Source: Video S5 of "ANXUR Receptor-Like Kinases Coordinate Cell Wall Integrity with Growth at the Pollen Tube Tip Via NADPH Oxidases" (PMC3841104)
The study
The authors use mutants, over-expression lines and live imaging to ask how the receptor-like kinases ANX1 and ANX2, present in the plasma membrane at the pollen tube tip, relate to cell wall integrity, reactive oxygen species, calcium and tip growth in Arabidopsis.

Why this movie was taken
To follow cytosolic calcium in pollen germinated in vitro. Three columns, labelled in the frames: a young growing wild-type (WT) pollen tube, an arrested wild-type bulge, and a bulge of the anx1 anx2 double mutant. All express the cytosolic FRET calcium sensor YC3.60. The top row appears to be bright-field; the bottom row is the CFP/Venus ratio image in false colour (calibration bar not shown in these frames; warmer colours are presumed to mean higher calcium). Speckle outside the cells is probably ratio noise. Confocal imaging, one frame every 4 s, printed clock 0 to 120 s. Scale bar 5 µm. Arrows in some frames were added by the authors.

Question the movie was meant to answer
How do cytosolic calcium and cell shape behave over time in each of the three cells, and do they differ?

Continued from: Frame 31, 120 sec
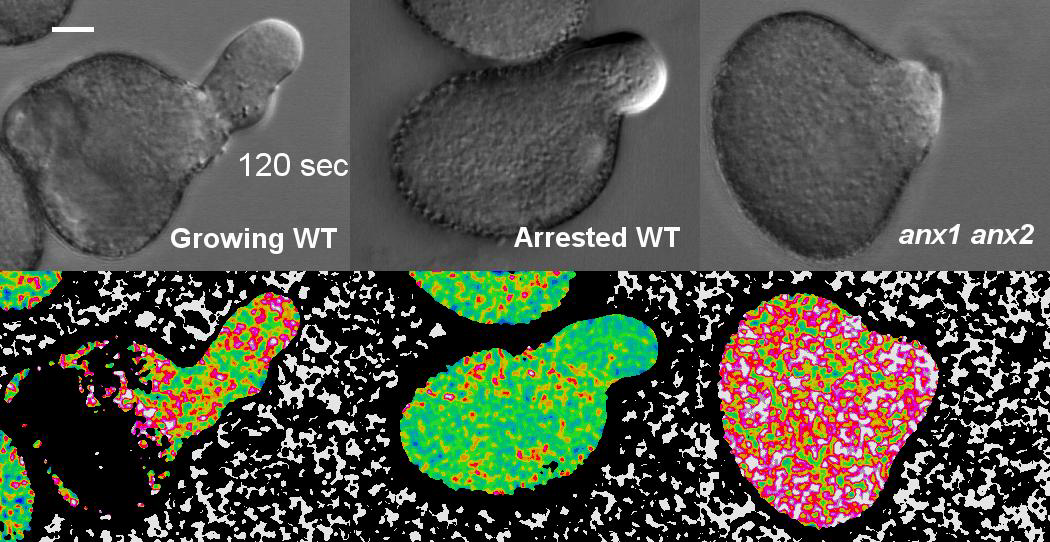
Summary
A germinating pollen grain grows by yielding its apical wall to turgor while secretion supplies new wall. In tubes studied elsewhere, calcium entering at the tip helps coordinate this, and ANX1/ANX2 act in a RALF peptide pathway that supports wall integrity and activates calcium channels (PMC9810639). The growing wild-type tube extended roughly 4 µm in 120 s, unevenly: a spurt at 24-32 s, a near-stall at about 40-56 s, then steadier growth. It kept YC3.60-reported calcium higher in its dome than at its base, with peaks at about 32, 56, 92 and 104 s on an irregular schedule, the last two separated only by a shallow dip, while sensor-bearing cytosol in its grain shifted around a probable vacuole. The arrested wild-type bulge did not extend and stayed evenly low, though its cytoplasm kept moving, so arrest was not death. The anx1 anx2 bulge also did not measurably extend; its ratio was patchily higher, without recurring tip pulses. At 76-80 s calcium rose locally in its bulge. At 84 s it surged through most of the grain, reaching the far pole by 88 s as material began to leak. Calcium fell on the far side by 96-100 s, crept up again, and held a raised plateau at 116-120 s. The grain shrank by only about 0.1 µm in radius, so turgor probably drove only limited discharge.

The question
The three cells clearly differ. Growing wild type combined extension with a tip-high gradient and recurring apical rises (32, 56, 92, 104-108 s). Calcium did not track growth simply: the first peak followed a growth spurt, but the second came while the tip was almost still. Arrested wild type stayed static and low at every time (compare 0, 48 and 120 s). The anx1 anx2 cell stayed static and patchy until 72 s, raised bulge calcium at 76-80 s, surged at 84 s, visibly leaked from 88-92 s, and never restored low calcium (96-120 s). The movie answers the descriptive question clearly for these cells, but only partly as a comparison of genotypes. Lack of pulses in the mutant agrees with another study, which saw no calcium elevation in anx1/2 grains during germination (PMC9810639). There is one cell each, 4 s sampling barely orders growth and calcium, and the display saturates during the surge. It cannot show whether calcium caused rupture or followed an invisible breach.

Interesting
1. The mutant's bulge raised calcium about 8 s before the flood and 12 s before visible leakage. It may mark channels opened by a yielding wall, or a leak too small to see. I am confident of the local rise, which stands well outside its earlier fluctuation, and unsure of the mechanism. A membrane-impermeant dye in the medium with faster imaging, and channel blockers or low external calcium, would separate these.

2. The surge then crossed roughly 20 µm within about 4 s. Strongly buffered diffusion may be too slow, suggesting store release or widespread channel opening. I am confident of the speed at this sampling, not of the route. An ER calcium sensor and laser puncture of wild-type bulges would test it.

3. The breached cell partly cleared its calcium by 96-100 s, then relapsed to a plateau without collapsing. Steady entry may balance pumps and organelles, but sensor loss could distort the ratio. I am moderately sure of the relapse. Separate CFP and Venus intensities and pump inhibitors would help.

4. The arrested wild-type bulge had slightly but consistently lower calcium than its own grain, the reverse of a growing tube. In other Arabidopsis tubes, growth arrest brings large tip calcium spikes (PMC5853864), so this quiet bulge may be a different state, perhaps before tube growth is established, or it may differ in thickness or organelle content. I am fairly sure of the difference, unsure of its cause. More cells, followed through arrest and restart with calibrated ratios, would test it.

